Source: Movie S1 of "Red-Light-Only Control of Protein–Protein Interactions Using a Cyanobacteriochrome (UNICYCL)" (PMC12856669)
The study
The authors develop a small light-responsive protein pair for optogenetics. One partner is NpF2164g6, a cyanobacteriochrome GAF domain carrying a bilin chromophore that absorbs red light; the other is BNp-Red-1.2, a small binding protein obtained by phage display.

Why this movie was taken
It is a cell-free microscopy test with purified proteins. Agarose beads coated with NpF2164g6 were mixed with control beads coated with IgG, in buffer containing 500 nM BNp-Red-1.2 fused to the red fluorescent protein mCherry, and kept 1 h in the dark before imaging. The grey signal should be mCherry (excited at 555 nm, 20x air objective, background subtracted), so it reports where the binder is; the channel is not labelled in the frames. There is a single panel. The corner label gives the lighting, "625 nm" (red illumination) or "Dark". The printed clock runs from 00:00 to 49:13, most likely min:s, about 6 s per frame. Scale bar 40 µm.

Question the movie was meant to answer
Does the location of the fluorescent binder depend on the lighting, and if so, how fast and how repeatably?

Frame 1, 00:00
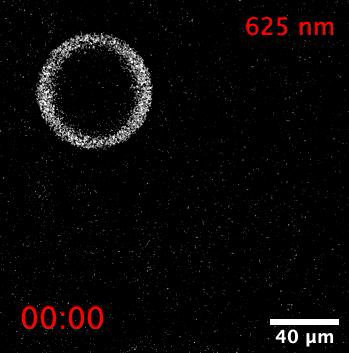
The system is a two-protein switch rebuilt on beads, without cells. NpF2164g6 is immobilised on porous agarose, while its partner, BNp-Red-1.2 fused to mCherry, is free to diffuse in and out. In red-absorbing cyanobacteriochromes generally, a red photon isomerises the bilin about its 15,16 double bond, the surrounding GAF domain rearranges, and the protein returns by thermal reversion or a second photon. A binder that recognises only one state should therefore be captured or released as the light changes. The experiment probes this through mCherry's location, with IgG beads as a control for non-specific sticking.

At time zero, the binder is concentrated on one bead about 65 µm across, presumably an NpF2164g6 bead. mCherry fills an outer shell roughly 10 µm thick, so binding reaches into the gel; the empty core suggests that the coupled receptor, or the binder's penetration, stops there. Free binder is at background level, partly because background was subtracted. No second bead is visible, although an unlabelled IgG bead could be present unseen.

The label already reads 625 nm, but after an hour of darkness this first frame probably still shows the dark-adapted complex. One frame cannot settle that: loss of the shell under red light would support dark-state binding, while persistence would argue against it.

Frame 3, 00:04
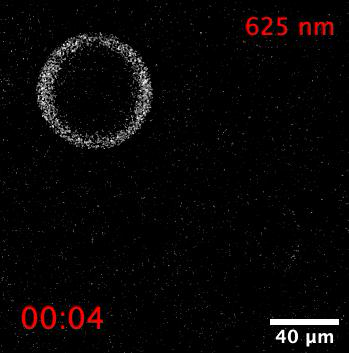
The bead is already releasing its binder: its mCherry shell loses about a fifth of its brightness in the first 2 s of red light and about a third by 4 s. This leans toward the dark-adapted NpF2164g6 being the state that BNp-Red-1.2 holds, with photoconversion lowering its affinity.

The shell thins out in density while keeping its outer edge and depth, so loss occurs through the whole receptor layer rather than advancing inward from the surface. That fits red light reaching all the receptors at once. A free protein of this size should diffuse across 10 µm of gel in roughly seconds, so escape need not be much slower than unbinding, although recapture by receptors not yet converted could delay it. Released binder forms no visible halo, as expected if it dilutes quickly into the buffer.

Bleaching of mCherry by the 555 nm imaging light could also dim the shell. Recovery in darkness would argue for reversible release instead.

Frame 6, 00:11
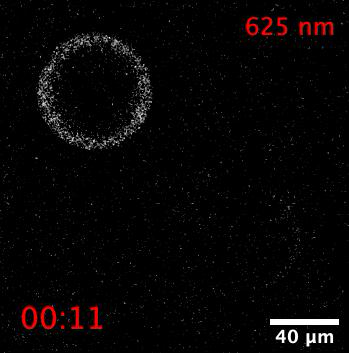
The NpF2164g6 bead keeps losing BNp-Red-1.2 under red light: over these 7 s its mCherry shell fades from about two thirds to a little under half of its starting brightness, so half the signal is gone within about 9 s. In another cyanobacteriochrome, isomerisation is ultrafast but the final photoproduct forms in milliseconds to about a second (PMC4067208). A decline over many seconds therefore probably reflects how often receptors absorb a red photon, how fast converted complexes come apart, and rebinding of the 500 nM free binder to receptors still in the dark state. This movie cannot yet separate these, nor exclude mCherry bleaching.

The shell keeps its outer edge and roughly its depth as it dims all around the bead, again favouring release throughout the receptor layer over a front moving inward.

A very faint arc, hinted at earlier, is now discernible away from the bright bead. It may be the edge of an IgG control bead, but it is barely above noise and need not mean bound binder.

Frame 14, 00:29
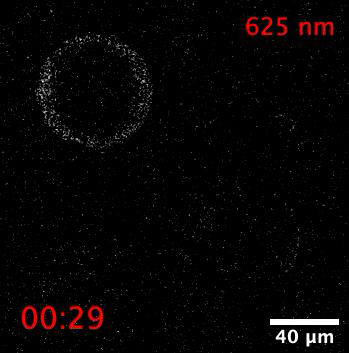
The NpF2164g6 bead has now lost about four fifths of the mCherry signal it held at the start, and it is still losing more. Over these 18 s of red light its shell fades to a sparse remnant, ever more slowly but without a plateau. Because 500 nM free binder still bathes the bead, loss this deep, if it is release, means that red-converted receptors bind too weakly to refill from that pool. The remnant is probably mostly binder whose receptor has not yet been converted or whose complex has not yet come apart; some may sit on thermally reverted receptors or bind the converted state weakly.

The inner and outer parts of the shell fade in proportion, so diffusion out of the gel still does not look limiting. Release on a scale of tens of seconds probably reflects photon supply and complex dissociation, but mCherry bleaching would give a similar decay, and only a dark period can separate them.

The faint arc reappears in the same place, making a real second bead, perhaps IgG-coated, more likely; its signal is too close to noise to follow.

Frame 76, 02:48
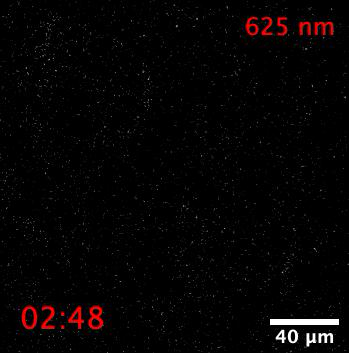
The NpF2164g6 bead gives up nearly all its remaining BNp-Red-1.2 under continued red light. Its mCherry shell falls from about 20% of the starting signal to about 5% by 01:15, then more slowly, and by 02:48 about 2% is left, with only traces standing out from noise.

If this is release, red light now keeps almost all receptors in the weak-binding state, with photoconversion outpacing any thermal return, so the 500 nM free pool cannot refill the bead. The slow tail probably reflects the last complexes coming apart and some recapture, though background subtraction may hide a small bound fraction.

Averaged over this interval, the faint arc proves to be one edge of a second bead of nearly the same size, presumably IgG-coated. It is bright on one side and darker than its surroundings on the other, with an interior like the buffer. That pattern looks more like light bending at the bead's edge than binder sticking all round it. A third faint bead abuts the NpF2164g6 bead on its opposite side. Neither carries a shell like the one that is emptying, so strong binding is specific to the bright bead, but bleaching still awaits the dark test.

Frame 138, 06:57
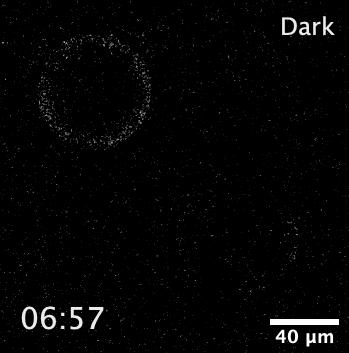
The NpF2164g6 bead recaptures BNp-Red-1.2 once red light is off. Its shell stays near noise to the last valid red frame at 04:48 (04:50 is blank), despite 500 nM free binder. No frames cover the next minute; by 05:47, labelled dark, a faint mCherry ring has returned, and by 06:57 it reaches about 13% of the starting signal.

This strongly favours reversible release over bleaching as the main cause of the earlier loss. The bilin in many receptors has probably relaxed thermally to its dark state, restoring the surface the binder recognises. The 555 nm imaging light could help if the photoproduct absorbs green.

The binder does not return evenly. It first concentrates at the outer rim, unlike the shell at equal brightness during release, and the side facing the presumed IgG bead fills about twice as strongly as the side against the third bead. Uniform thermal reversion alone would not predict this. Supply probably also matters: reverted receptors trap incoming binder where it arrives first, and neighbouring beads may obstruct or compete for it.

The presumed IgG bead's edge appears intermittently in both lightings without clear strengthening.

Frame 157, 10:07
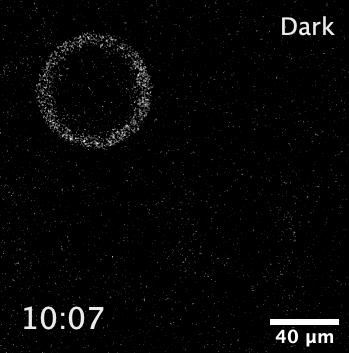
The NpF2164g6 bead keeps refilling with BNp-Red-1.2 in the dark: its mCherry shell roughly triples over these three minutes, to about 40% of its starting signal at 10:07, at a nearly steady rate and with no plateau. Red light removed half the signal in about 9 s, so recapture is far slower than release.

Two slow steps could set this pace. The bilin must return thermally to its dark state; in red/green relatives this takes from seconds to many hours, with a half-life of 3.3 min in one (PMC6121604). Binder must also reach the bead and get past receptors that trap it at the surface. The filling pattern supports a part for supply: the inner gel lagged at first and has now caught up to the proportions seen during release, while the side against the third bead is filling but still trails the side facing the presumed IgG bead.

The binder accumulates despite continued imaging, further weakening bleaching as the main cause of the loss.

The presumed IgG bead does not strengthen as the NpF2164g6 bead fills, as expected for a bead without the receptor.

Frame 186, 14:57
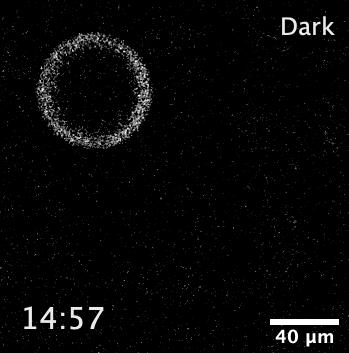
The NpF2164g6 bead continues to take up BNp-Red-1.2 in the dark, more slowly but still substantially. Its mCherry shell rises from about 40% to about 60% of the starting signal over almost five minutes, well beyond the flicker between frames, at about 60% of the previous rate. Slowing is what first-order thermal reversion predicts, because fewer red-converted receptors remain to return and open new binding sites. It is also expected if supply is limiting and sites fill up. With the rise continuing after ten minutes of darkness, the bead is not yet at equilibrium. A mixed receptor population maintained by the 555 nm imaging light could also flatten the curve.

The shell fills across its existing depth while the core stays empty, and the inner gel now gains at least as fast in proportion as the rim. The inner boundary therefore probably marks where coupled receptor ends rather than how far the binder penetrates. The side against the third bead is catching up with the rest.

The presumed IgG bead's edge flickers in and out near noise without gaining binder.

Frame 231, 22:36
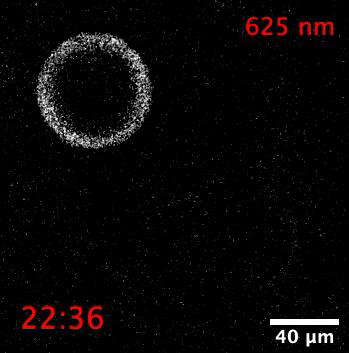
The NpF2164g6 bead keeps gaining BNp-Red-1.2 through the rest of the dark period, slowly but measurably. Its mCherry shell rises from about 60% to roughly 75% of the starting signal, though single steps are often no larger than the flicker, and reaches about 80% at 22:36. Recapture over more than 17 minutes of darkness, against release in about a minute, fits slow thermal return of the bilin together with slow supply of binder. Continued gain also argues against bleaching outpacing binding.

The shell keeps its depth and empty core, as expected if the boundary marks where receptor ends. The side against the third bead has now caught up, so the bead is about as evenly loaded as at the start. The early unevenness therefore came from how binder arrived, not from missing receptors on that side.

Red light is on again, yet the shell is still full, so illumination has probably only just begun and few complexes have come apart. A second loss at the earlier pace would show that the reverted receptors are still switchable.

The presumed IgG bead's faint arc comes and goes without a sustained gain.

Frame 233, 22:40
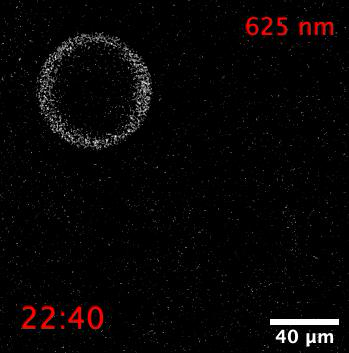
The NpF2164g6 bead is beginning a second release of BNp-Red-1.2. In 4 s of renewed red illumination its mCherry shell loses about a fifth and then about 40% of its signal in two successive steps, all around the bead, after gaining slowly through the dark. The first exposure removed about a third in the same time, so receptors that recovered in darkness can be photoconverted again and weaken their hold on the binder at least as quickly. Whether release will go as deep is not yet known.

The shell keeps its outer edge and approximate depth, again favouring unbinding throughout the receptor layer.

Frames are 2 s apart under red and 10 s apart in darkness, so the imaging dose differs. Bleaching alone is still a poor explanation. The shell drops by about a fifth between frames here, whereas it gained through a hundred exposures in the dark; replacing such a loss every 10 s would need fresh binder to exchange far faster than the recapture just seen.

The presumed IgG bead's edge stays near noise, too weak to test whether the dimming is specific.

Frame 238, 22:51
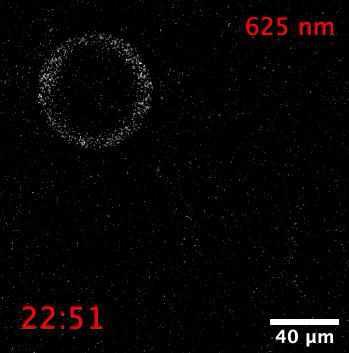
The NpF2164g6 bead continues its second release of BNp-Red-1.2. Over these 11 s of red light its mCherry shell falls by about half, leaving a sparser ring with about a third of the signal it had when the light came on. At about 15 s into the first exposure the bead had likewise kept about a third, so the pace repeats closely and the dark-recovered receptors have kept their switching ability.

The graded decline probably sums many independent receptors: each complex falls apart at its own moment after its bilin absorbs a photon, so the bead empties smoothly although each molecule switches abruptly. Loss still spans the whole shell and all its sides, without an inward front or a halo of released binder. The lopsided filling seen in darkness has no counterpart in release, as expected if every receptor is lit at once and escape is not limiting.

Frequent mCherry excitation could still contribute slightly to the dimming. The presumed IgG bead shows only a faint, intermittent edge, too weak to serve as a bleaching control.

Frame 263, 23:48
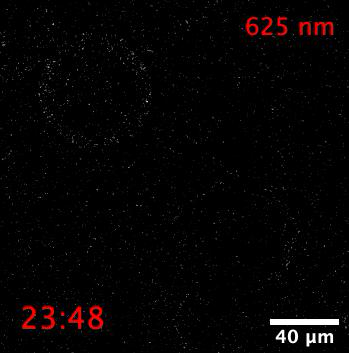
The NpF2164g6 bead completes most of a second release of BNp-Red-1.2, repeating the first cycle. Its mCherry shell falls to about a tenth of its level at light-on by 23:20, then more slowly to about 6% at 23:48, a sparse, broken ring about 70 s into red light. The first release was down to about the same fraction at this stage, so one round of conversion and dark recovery left no obvious pool of binder that cannot be released.

Fast loss followed by a slow tail could mean that complexes or receptors differ in how quickly they let go, or that some binder is recaptured on its way out. With 500 nM binder still present, such low occupancy suggests that the red-converted receptor's dissociation constant is probably micromolar or weaker.

The presumed IgG bead's edge persists intermittently and now looks nearly as strong as the shell's remnant. Because that edge is bright on one side only, it may not be bound mCherry, so its persistence says little about bleaching.

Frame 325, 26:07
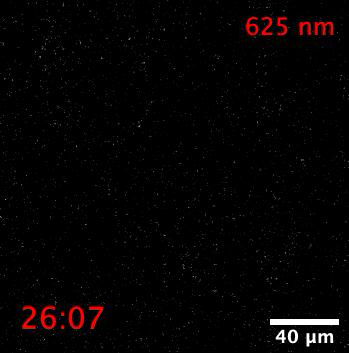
The NpF2164g6 bead loses most of its last BNp-Red-1.2 and then stays nearly empty under continued red light. The sparse ring left at 23:48 is close to noise by 24:10, and afterwards only partial traces of the shell flicker in and out in single frames. As in the first cycle, the remnant was a slow tail rather than a plateau, and release goes about as deep as before, to about 2% of the full signal.

The bead has probably reached a light-driven steady state. Receptors still revert thermally, but reversion seems to take minutes, whereas red light converts them within tens of seconds or less. Only a small fraction should therefore be able to bind at any moment, despite the 500 nM pool.

Averaged over this interval, a faint ring still runs right round the NpF2164g6 bead, as a small bound fraction would give. The presumed IgG bead instead shows an edge bright on one side and dark on the other, so the two faint signals are probably different in kind. Background subtraction may hide some residual binding.

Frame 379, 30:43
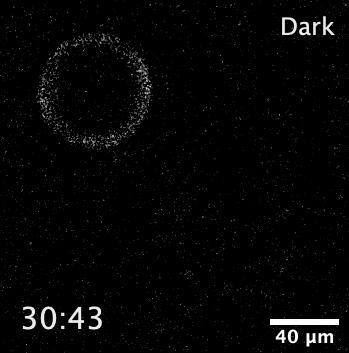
The NpF2164g6 bead begins a second recapture of BNp-Red-1.2, so the receptors revert again after a second full release. It stays nearly empty to the end of red light at 27:26 and through the first half minute of darkness. A ring rises above noise from 28:13, is clear by 29:13 and more than doubles by 30:43, to about a quarter of the starting signal. Free binder at 500 nM was present throughout, so darkness probably restores binding sites as the bilin relaxes thermally, over minutes.

The pattern of the first recapture repeats. The ring is weighted toward the outer rim, more than at equal brightness during release, and the side facing the presumed IgG bead fills about twice as strongly as the side against the third bead. Binder supply therefore probably shapes the filling along with reversion.

Exposures are about 10 s apart in darkness against 2 s under red, but lighter bleaching would not explain the specificity: the presumed IgG bead's arc, about as visible as the shell at 27:43, gains nothing as the shell fills.

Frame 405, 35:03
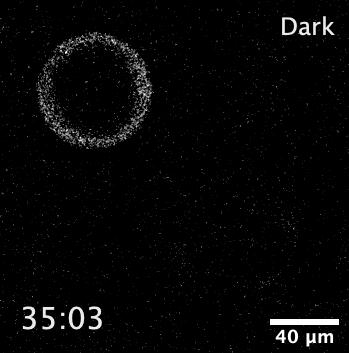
The NpF2164g6 bead keeps recapturing BNp-Red-1.2 about as gradually as in the first dark period. Over these four minutes its mCherry shell roughly doubles, from about a quarter to about half of the starting signal, with a pause around 31:23 no larger than flicker. After roughly 7.5 minutes of darkness there is no plateau, and the signal is close to that at the same point of the first recapture. If the dark state binds much more tightly than 500 nM and supply kept up, shell density would approximately report the fraction of receptors whose bilin has reverted.

Supply may not keep up: a densely coupled bead can hold far more binder than the nearby buffer, so diffusion to it could take minutes to fill it. That should load the outer gel and the most open side first. The bead shows both, since the inner gel and the side against the third bead start behind and are now catching up. Reversion and supply therefore probably limit recapture together.

The presumed IgG bead's arc comes and goes with no sustained gain.

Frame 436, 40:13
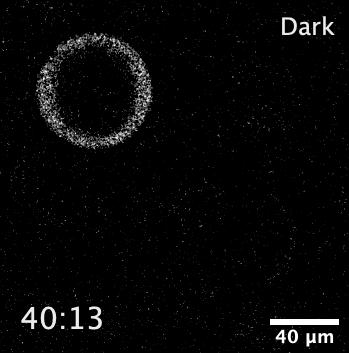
The NpF2164g6 bead keeps gaining BNp-Red-1.2 in darkness, but more slowly. Its mCherry shell rises from about half to about two thirds of the starting signal over these five minutes, a clear gain although most single steps are no larger than the flicker. This repeats the slowing of the first dark period at a comparable stage, as expected when fewer red-converted receptors remain to revert and fewer sites remain to fill. It is not yet equilibrium.

The signal after about 13 minutes of darkness matches that of the first cycle at the same point, so two rounds of red light have neither inactivated many further receptors nor noticeably depleted the free binder. If reversion sets much of this pace, the released state outlasts the light by minutes, so intermittent red pulses could probably keep the partners apart; this movie does not test that.

The inner gel and the slower side are now nearly level with the rest, while the core stays empty. The presumed IgG bead's arc reappears faintly near the end, no stronger than before.

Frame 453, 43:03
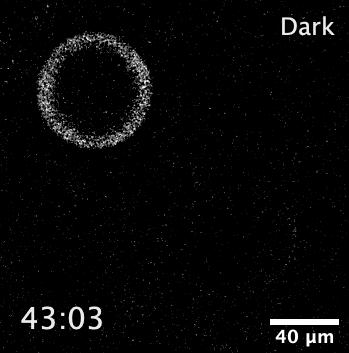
The NpF2164g6 bead is still taking up a little BNp-Red-1.2: over these three minutes of darkness the trend of the mCherry shell rises slightly, by about a twentieth, although single frames vary as much. The shell keeps its depth and empty core. After roughly 15 minutes of dark recovery, most red-converted receptors have probably reverted and filled, so few new binding sites appear. The first cycle also gained slowly at this stage, so the bead is approaching equilibrium rather than at it.

A nearly steady shell need not mean static complexes. Individual binders may still be leaving and being replaced from the 500 nM pool, and such exchange, if fast enough, would also replace any mCherry bleached by imaging. The movie cannot show that turnover, because bound and incoming molecules look alike.

The presumed IgG bead's arc comes and goes near noise, again without gaining binder.

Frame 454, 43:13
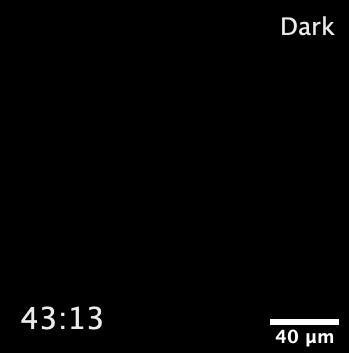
The binder almost certainly has not moved: this frame is blank, so it says nothing about whether the NpF2164g6 bead still holds BNp-Red-1.2. The whole mCherry shell disappears in 10 s while the label still reads dark, and the presumed IgG bead's faint edge and even the background grain vanish with it, as in the blank frame at 04:50 under red light. Real release leaves that grain in place. Under red light, the bead thinned gradually and still kept a partial shell after about 15 s, so complete loss in 10 s without red light would need complexes to fall apart much faster than they did when driven.

A missed 555 nm exposure or a processing error is the likelier cause. If so, the dark-state complexes persist unseen, and the shell should return at its earlier density in the next valid frame. Slow refilling from a sparse ring would instead indicate true release. Until then, the reading at 43:03 of a nearly filled bead stands.

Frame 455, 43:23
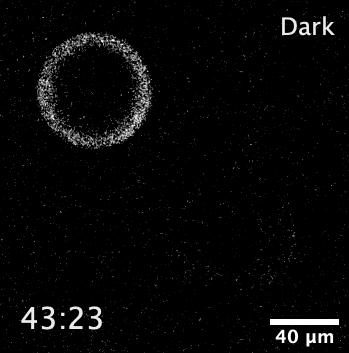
The NpF2164g6 bead still holds its BNp-Red-1.2, and the complexes almost certainly persisted through the blank frame. Ten seconds later, still in darkness, the mCherry shell is back at its earlier brightness, dense and continuous, with the same outer edge, depth and empty core. The background grain and the presumed IgG bead's faint edge return with it. Had the binder really left, the bead should have refilled as it did after both red exposures, from a sparse ring over many minutes. A full shell within 10 s would need binding far faster than anything seen here, so 43:13 is best treated as a failed exposure or processing error and left out of any kinetic fit.

The dark-state complex therefore continues its slow approach to equilibrium after about 16 minutes of recovery, with nothing to suggest spontaneous collective release. The bead is loaded for another red exposure, which would test whether release repeats a third time.

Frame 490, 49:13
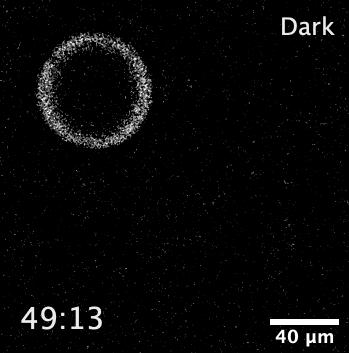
The NpF2164g6 bead stays loaded with BNp-Red-1.2 to the end of the movie and has nearly stopped gaining. Over almost six minutes of darkness its mCherry shell rises by at most a few per cent, less than the flicker, with the same depth and empty core and an even load on all sides. After roughly 21 to 22 minutes of recovery, longer than the first dark period, thermal reversion has probably returned nearly all receptors that can return, and they have filled. The steady shell also supports treating 43:13 as a failed frame.

The third red exposure I anticipated does not come, so repeatability rests on two releases, each about 90% complete in about 50 s, and two recaptures over many minutes. The bead regains about three quarters of its starting signal, close to the level late in the first dark period, so the second cycle brought no clear further loss. The shortfall could be receptors that fail to revert, or lost fluorescence or focus: the presumed IgG bead's edge also ends dimmer than it was early on. That bead never gains a shell, consistent with specific, dark-state binding to NpF2164g6.

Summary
The beads carry a reversible protein switch: dark-adapted NpF2164g6 holds BNp-Red-1.2, and red light makes it let go. Presumably the bilin isomerises, the GAF domain changes shape, and the binder's recognition surface is lost; the movie shows only where mCherry is.

At 00:00, after an hour of darkness, binder fills a shell up to about 10 µm deep in one bead. Under 625 nm light a third of its signal is gone by 4 s, half by about 9 s, four fifths by 00:29 and almost all by 02:48. It stays nearly empty to the end of red light at about 04:50, despite 500 nM binder in the buffer. In darkness binder returns: faint at 05:47, about 40% of the starting signal at 10:07, and still rising slowly up to the second red exposure at 22:36. That exposure again removes about 90% in under a minute. The second recapture starts by 28:13 and is nearly flat from 43:23 to 49:13. In both recaptures binder first concentrates at the outer rim and on the side away from an abutting bead, then evens out; release shows no such pattern. The blank frames at 04:50 and 43:13 are almost certainly imaging faults.

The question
Yes, binder location depends on lighting, and the movie answers this clearly: the shell is full at 00:00, nearly empty at 02:48, largely refilled at 22:36, nearly empty by 26:07 and largely refilled at 49:13. Recovery in darkness argues against bleaching as the main cause, although imaging is five times more frequent under red.

Speed is answered for this bead. Half the signal leaves in 7 to 9 s, with a slow tail; recapture has a half-time of about 5 to 6 min. Background subtraction clips dim signal, so these are approximate. Two releases and two recaptures agree closely, so repeatability is supported, but in one bead. Specificity is weaker: two other faint beads gain no shell, but their identity as IgG controls is unconfirmed, and the faint edge of the clearest one is probably optical.

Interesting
1. Release is some forty times faster than recapture. Thermal reversion probably contributes; red/green relatives range from seconds to many hours, with a half-life of 3.3 min in one (PMC6121604). The lopsided, rim-first filling suggests that binder supply also limits recapture (moderately sure). The 555 nm imaging light might speed reversion. Measure reversion of free NpF2164g6 by absorbance, then vary binder concentration, receptor density, bead spacing and imaging interval.

2. The shell empties evenly across its depth but fills from the outer rim inward, while the core stays empty. Escape is probably not limited by diffusion, whereas entry is slowed by receptors that trap binder; receptor coupling probably stops at the inner boundary (moderately sure). Label the receptor directly to map it, and follow radial profiles on isolated beads.

3. The shell regains only about three quarters of its starting signal, and about the same after both cycles. Some receptors may revert very slowly or be damaged, mCherry may be bleached, or focus or illumination may have drifted (low confidence); the presumed IgG bead's edge also dims late. Wait an hour in darkness, add fresh binder, and compare with a bead imaged equally often without red light.

